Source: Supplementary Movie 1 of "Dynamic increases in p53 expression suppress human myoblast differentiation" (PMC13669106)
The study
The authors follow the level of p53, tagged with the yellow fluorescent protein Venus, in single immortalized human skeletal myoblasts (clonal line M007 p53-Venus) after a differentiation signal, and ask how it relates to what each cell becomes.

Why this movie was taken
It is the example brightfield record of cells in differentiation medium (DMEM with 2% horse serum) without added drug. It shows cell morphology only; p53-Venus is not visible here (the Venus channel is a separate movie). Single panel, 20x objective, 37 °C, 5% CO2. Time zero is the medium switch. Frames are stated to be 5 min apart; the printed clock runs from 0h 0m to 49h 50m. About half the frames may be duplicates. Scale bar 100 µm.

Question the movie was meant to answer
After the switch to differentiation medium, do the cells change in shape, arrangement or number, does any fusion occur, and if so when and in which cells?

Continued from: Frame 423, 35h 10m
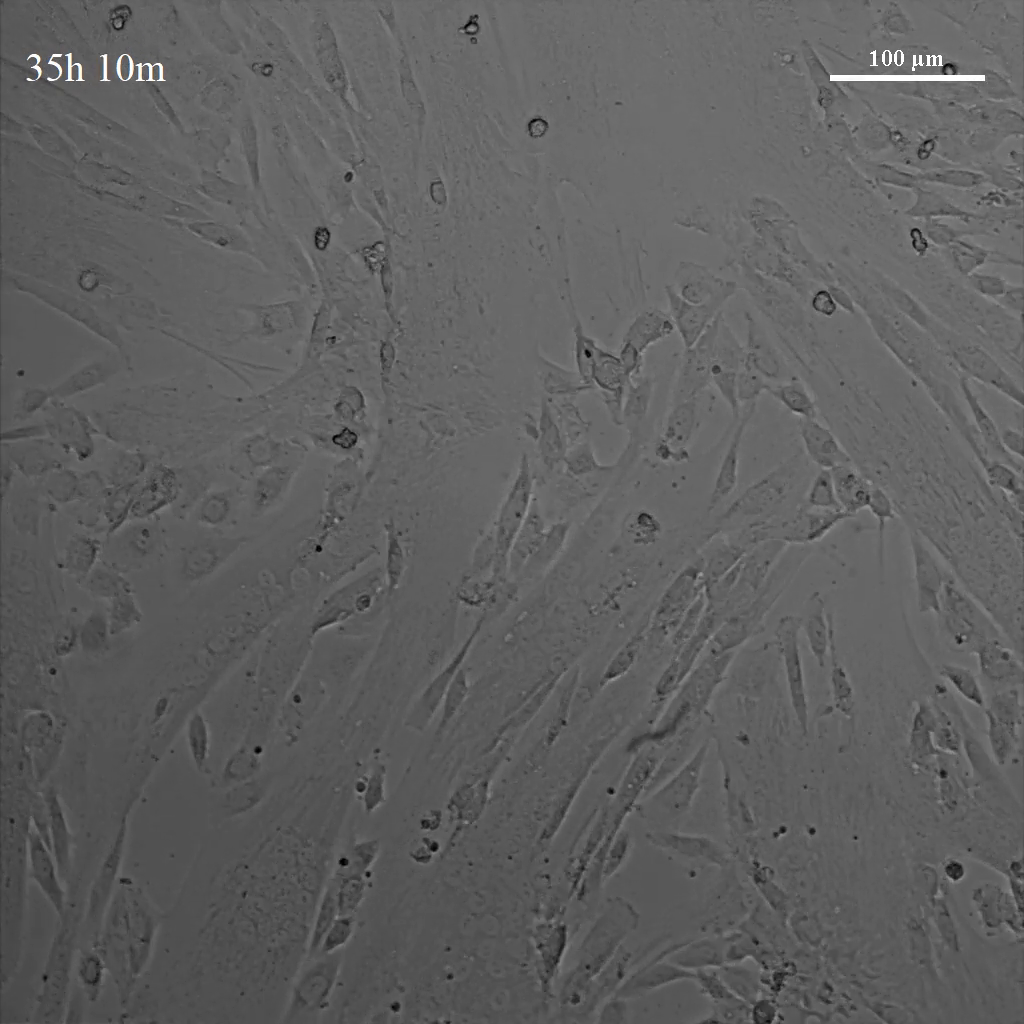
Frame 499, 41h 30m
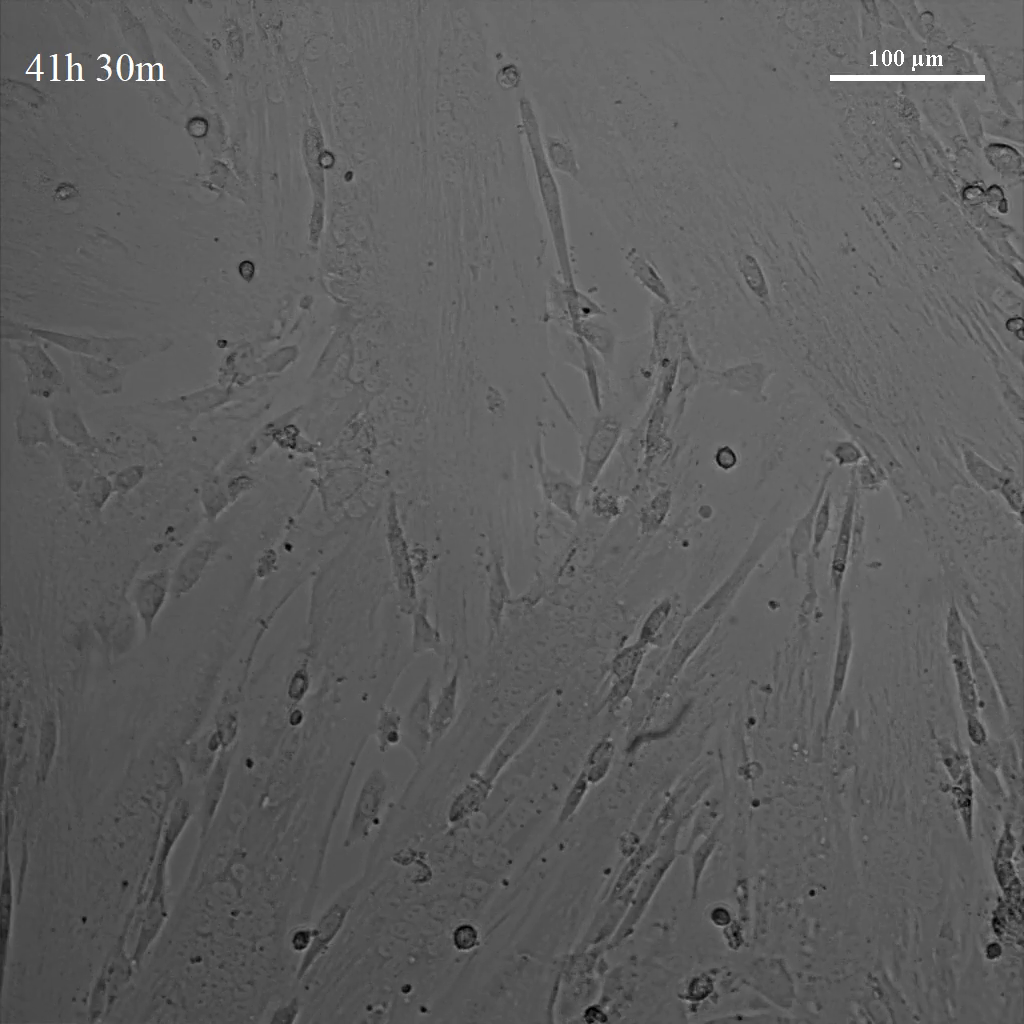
The culture is separating into broad, flat multinucleated myotubes and a shrinking set of single cells. By 41h 30m many distinct spindles have gone, notably at the upper left, leaving smooth expanses with fine parallel lines, possibly actin bundles or early myofibrils. Left of centre, nuclei with nucleoli cluster in borderless cytoplasm, other nuclei line the smooth bands above, and more fill the areas toward the bottom. Fusion very probably explains much of the loss of separate cells. However, no membrane merger is resolved, and death, migration or thin spreading could contribute.

The central knot was not a lasting collapse. One of its cells rounds to about 23 µm from 36h 25m to 37h 5m, then lengthens without splitting. The knot re-extends upward from 37h 15m, apparently along the tethering strand, forming a narrow chain roughly 200 µm long by 41h 30m. Its visible junctions suggest several aligned cells rather than one proven myotube.

I see no clear mitosis. A sphere near the bottom stays undivided for at least four hours, favouring death or detachment, although rounded groups at the upper right remain ambiguous. At the lower right edge, a dark heap of vesicles is present from about 40 h, probably dying cells or a failing myotube.

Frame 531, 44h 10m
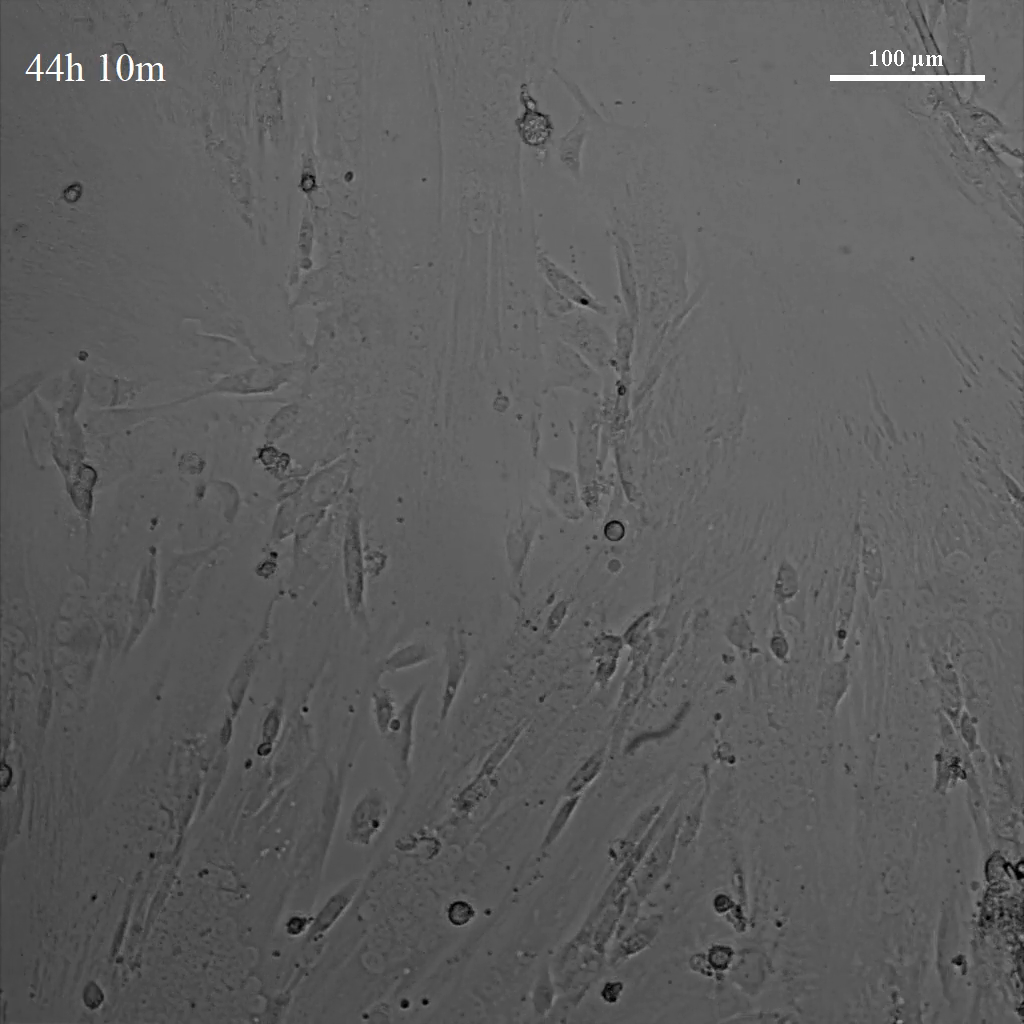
The culture keeps sorting into smooth, mostly stable expanses and mobile single cells, and the narrow upper chain proves temporary. From about 42h 50m its parts draw away from each other. By 43h 45m the upper one is short and broad, and by 44h 10m it is a rough, granular ball, while the lower cells shorten into spindles. This supports several attached cells rather than one myotube. The ball is probably blebbing and dying, though it is too recent to exclude irregular rounding.

Right of centre, one spindle travels about 200 µm toward the lower cells in 2h 40m, crossing the smooth area without being absorbed. It probably glides over flat cells, so contact alone does not produce fusion. Neighbouring spindles shorten, and some flatten until their borders fade; incorporation into a myotube or simple spreading could explain that.

Fine parallel lines and rows of nuclei persist, as expected of flat myotubes, but no merger is resolved. At the lower right edge the dark heap of vesicles spreads, so death or rupture is already under way in one part of the culture. I see no clear mitosis, and the bottom sphere remains undivided.

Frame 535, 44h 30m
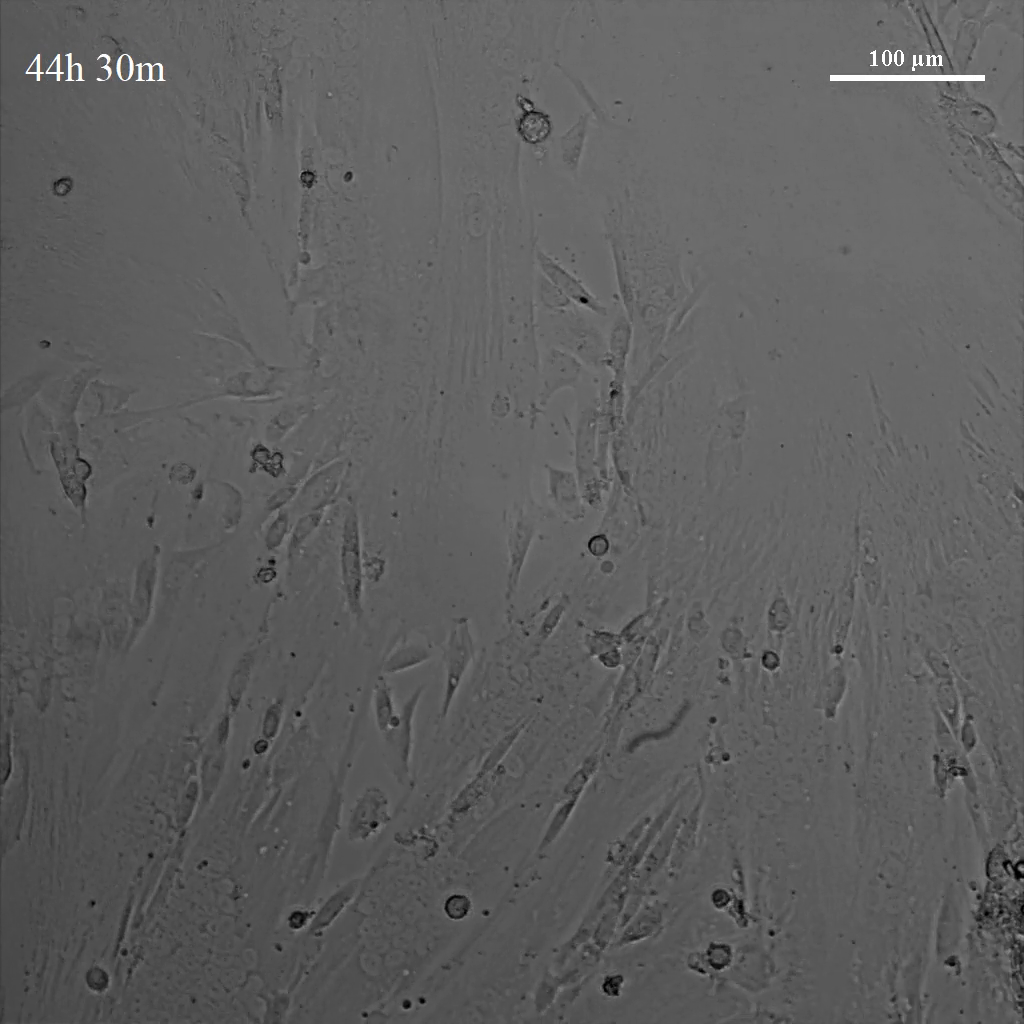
Single cells among the flat expanses keep losing adhesion and contracting, while the expanses themselves stay stable. Right of the lower centre, a teardrop cell draws in to a small, dark round body by about 44h 20m, and at the lower left another becomes a near-sphere by 44h 30m. Mitotic entry, detachment or death could each explain this; neither cell divides. In the cluster above the curved debris, a ragged cell pulls its hanging edge into a compact, rounded lobe, probably by actomyosin contraction.

The upper ball has a smoother rim but stays granular and undivided, with a knobbly stalk. The change leaves irregular rounding or loose attachment open beside death.

On the left, a clear spindle flattens and its outline fades, leaving fine processes, while cells just below separate into distinct spindles. Fading here looks like spreading, so a lost border alone is weak evidence of incorporation into a myotube. I see no merger or completed mitosis.

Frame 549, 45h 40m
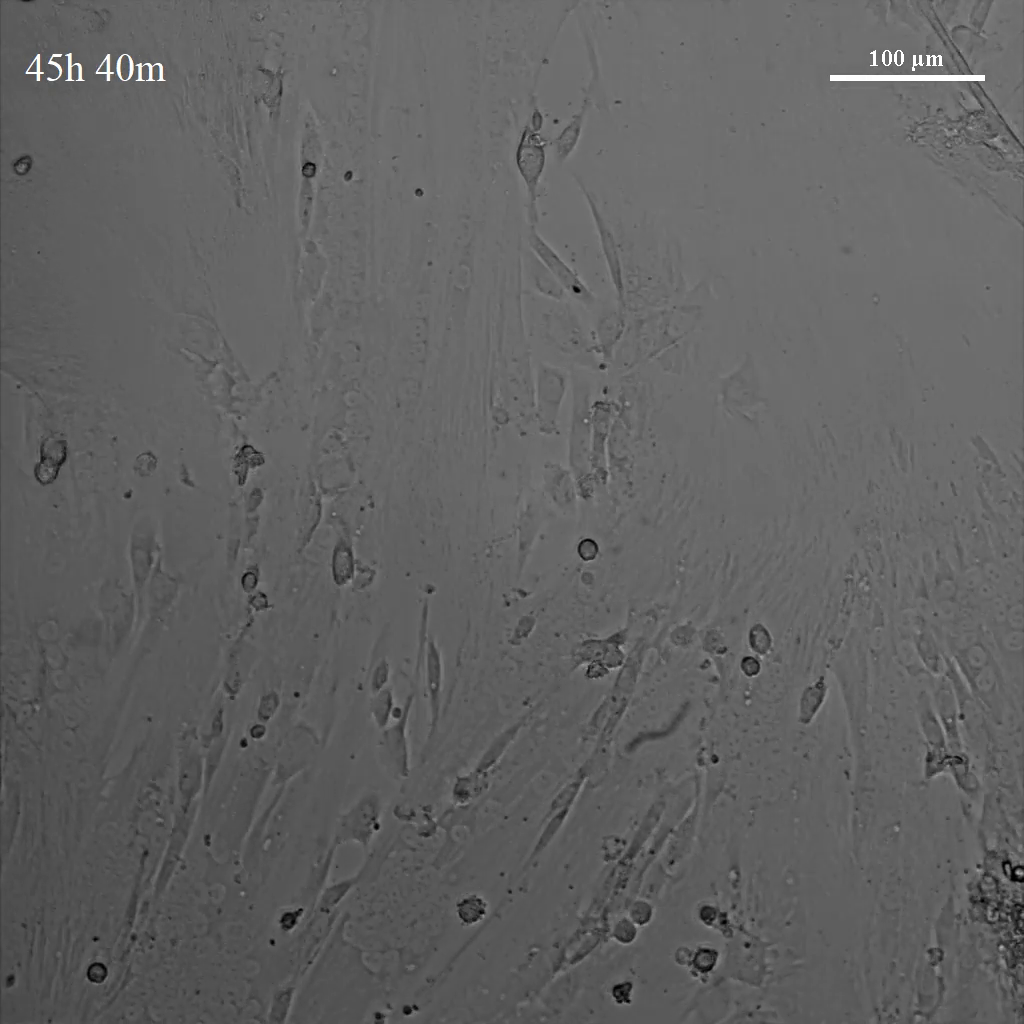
At least one myoblast probably still divides 45 hours after the serum cut, while most visible cells do not. At the bottom of the lower central stream, a spindle cell shortens and thickens by 45h 5m, rounds by 45h 15m and is a touching pair of smooth, similar-sized bodies from 45h 30m. That order fits mitosis and ends the long spell without a clear division, so cell-cycle exit remains incomplete.

The upper granular ball stays round until about 45h 15m, then sends a process down to the spindle below and becomes bipolar by 45h 40m. It was therefore loosely attached and alive, correcting my suggestion of death. The bottom sphere instead turns spiky, favouring death. At the left, the ragged cell abruptly contracts into two lobes; because one lobe was already present, I would not call this division.

Rows of nucleus-like ovals show within smooth, parallel bands above and left of centre, with more near the right edge. These strengthen the myotube reading, but no merger is visible.

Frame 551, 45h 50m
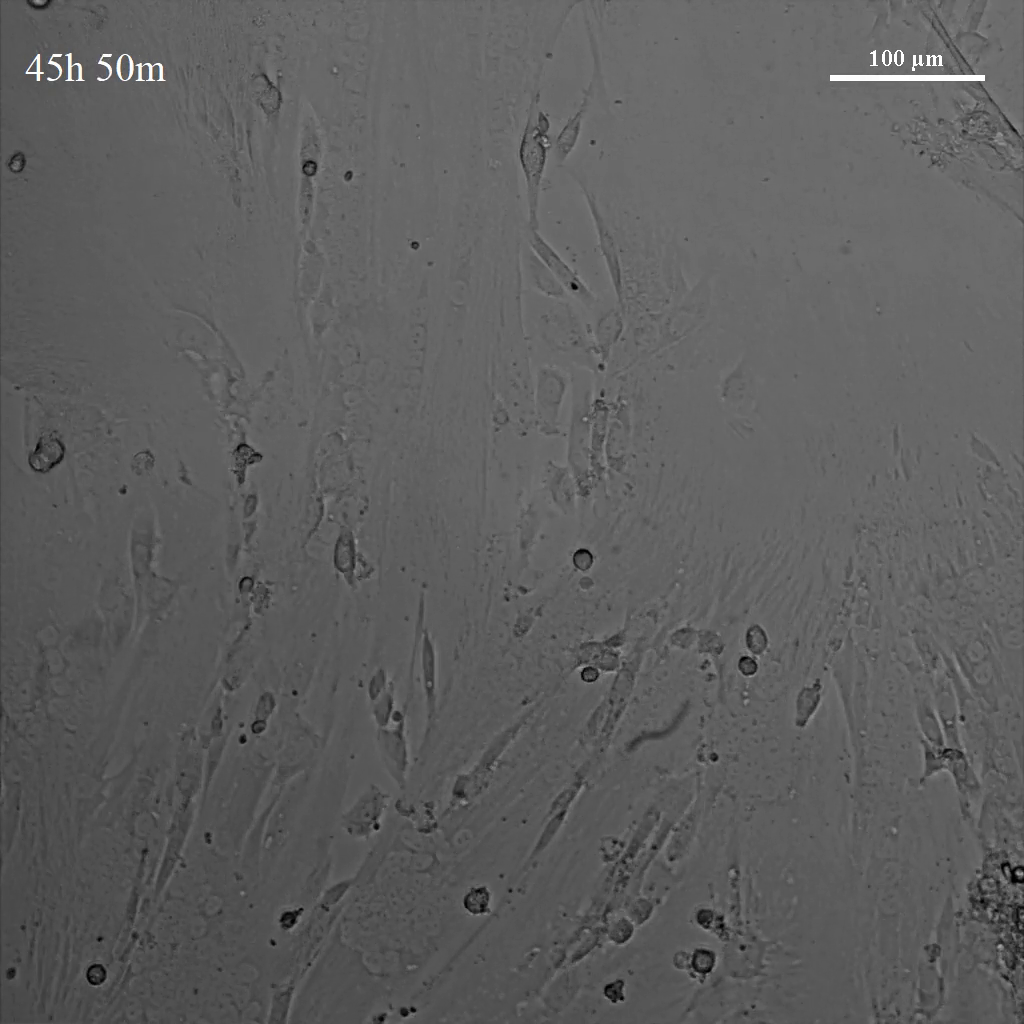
Single cells are still rearranging their adhesions on top of the stable flat expanses, and the one probable late division is finishing. In the touching pair at the bottom of the lower central stream, the upper body becomes paler and less sharply outlined by 45h 50m while its partner stays round. Daughters rebuilding adhesions after mitosis would do this, which supports my reading of division.

In the cluster above the curved debris, the ragged hanging lobe becomes a smooth, dark sphere about 12 µm across, still touching its neighbours. It is small for a mitotic cell and does not divide, so detachment or death is likelier. Right of the upper centre, a thin flat cell contracts, leaving short strands that are probably retraction fibres. The two-lobed cell at the left edge now looks like overlapping bodies, probably one lobe rolling over the other, not fusing.

The rows of nucleus-like ovals stay put, and I see no cell join the bands around them.

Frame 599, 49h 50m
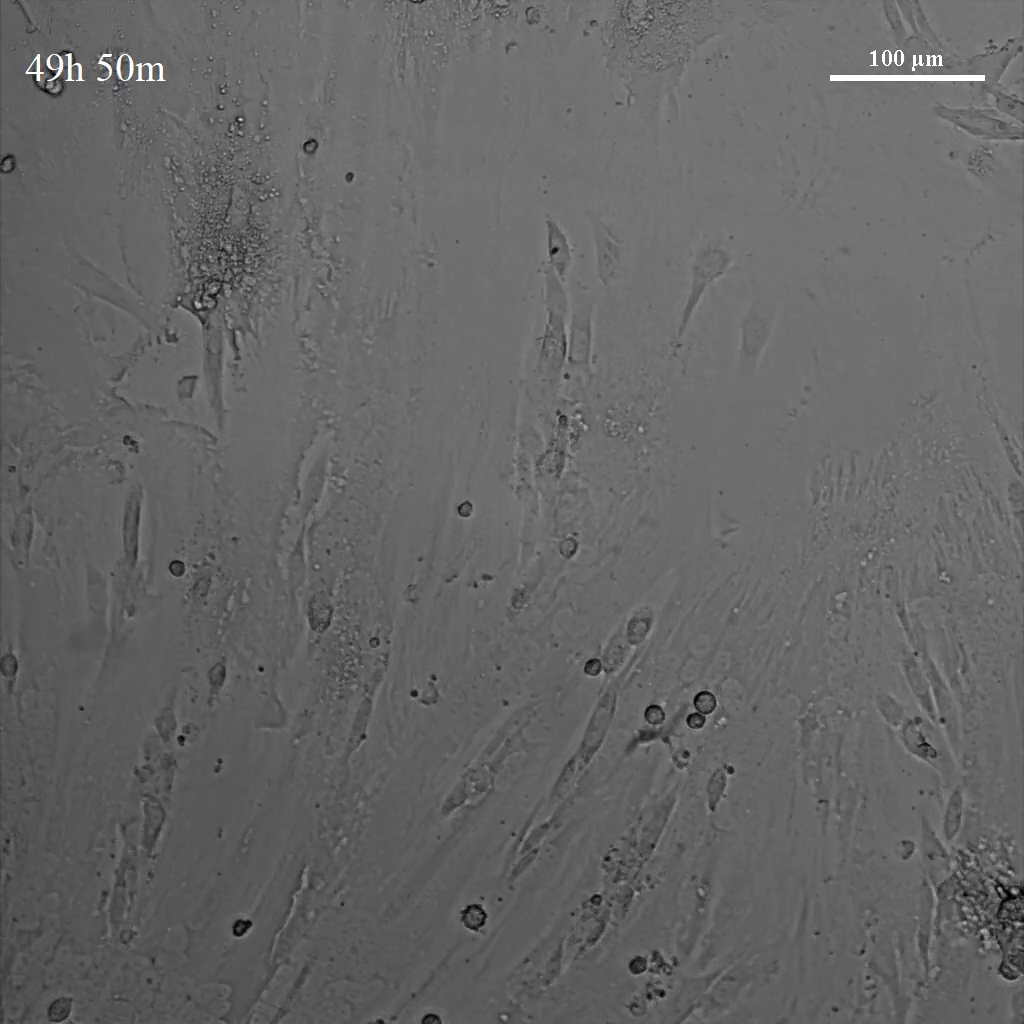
Part of the upper-left expanse now fails, so flat areas are not permanently stable. At the upper left, smooth cytoplasm becomes faintly granular by 48h 30m and is a dark mass of vesicles about 80 by 140 µm by 49h 50m. Its size would suit a dying or hypercontracting myotube, with blebbing as cortex and membrane separate, but a broad single cell is possible. A similar granular patch appears at the top edge, and the older heap of vesicles at the lower right persists. To the left, edges of the sheet pull apart into clefts, probably as tension exceeds adhesion.

Single cells stay mobile: a spindle carrying a dark, knobbly body moves about 100 µm upward to the mass, while the upper chain cells shift downward, bunch, and line up again as separate cells. The spiky bottom sphere remains undivided. I see no clear new mitosis.

By 50 hours, spindles have become fewer. Flat, very probably multinucleated areas became recognisable from about 27 h at the lower right, from 30 h at the lower left and by 34 h left of centre, then spread widely. Fusion is the likely explanation, but I never resolved a merger or which cells joined.

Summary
Cutting serum removes the mitogens that keep myoblasts cycling. In other work, MyoD-family factors and p21 then drive exit, myogenin and fusion. Here the response was slow and uneven. Cells began crowded and already aligned (0h 0m), so early alignment did not mark differentiation. They kept dividing, with frequent mitoses to about 20 h, a peak near 11 to 13 h, few at 20 to 23 h, some again to about 32 h, and one probable late division at about 45h 30m. Residual mitogens in 2% serum, or cells already past the restriction point, could explain this. Meanwhile, cells migrated, closed and reopened gaps, and some probably died. From about 27 h, nuclei with nucleoli crowded into borderless, flat cytoplasm, very probably the first multinucleated myotubes. These spread until, by 41h 30m, many distinct spindles had given way to smooth expanses with fine parallel lines and rows of nuclei. Remaining single cells moved, rounded and re-spread among or over them. Dark heaps of vesicles formed at the lower right from about 40 h and at the upper left by 49h 50m, probably dying or hypercontracting cells or myotubes.

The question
The movie answers most of it. Shape and arrangement clearly change: dense streams of spindles at 0h 0m and 22h 40m become smooth expanses with sparse single cells at 41h 30m and 49h 50m. Cell number first gains from divisions (0h 20m onward); later, visible single cells decline, but I made no full count, and fusion, death, migration and fading borders all contribute. Fusion very probably occurs: shared cytoplasm with several nuclei is hinted at from 26 h, recognisable at the lower right edge by 27h 35m, at the lower left by about 30 to 31 h and left of centre by 33h 55m, where about ten nuclei lie together. These times are when the products become visible, so the mergers came earlier. No membrane merger was resolved, so the partner cells remain unknown. Membrane and nuclear labels would settle this.

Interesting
First, division persisted to about 45 h beside myotubes. Some cells may ignore or escape the exit signal, or re-enter the cycle. I am confident of the early divisions and moderately so of the late one. By the same automated count, the paper's Nutlin-3 movie shows about 19 rounding episodes in its first 16 h against about 70 here, as expected if stabilised p53 blocks the cycle, although I did not match starting density. FUCCI reporters or EdU pulses, followed by p21 and myogenin staining, would test this.

Second, single cells seemed to glide over flat areas without joining them: one travelled about 200 µm by 44h 10m, and the narrow chain at 41h 30m later came apart. They may be reserve cells; in other human cultures about 38% of nuclei stay in such unfused cells after two days [PMC5471254]. The movement is clear, the explanation uncertain. Tracking sparsely labelled cells, then staining for Pax7, myogenin and myomaker, would test it.

Third, broad areas vesiculated, at the lower right from about 40 h, then at the upper left and top edge by 49h 50m. Myotubes may be failing through apoptosis, membrane rupture or excess contraction. The granularity is clear; which cells fail is not. Caspase and membrane-integrity dyes, calcium imaging and blebbistatin could separate these.

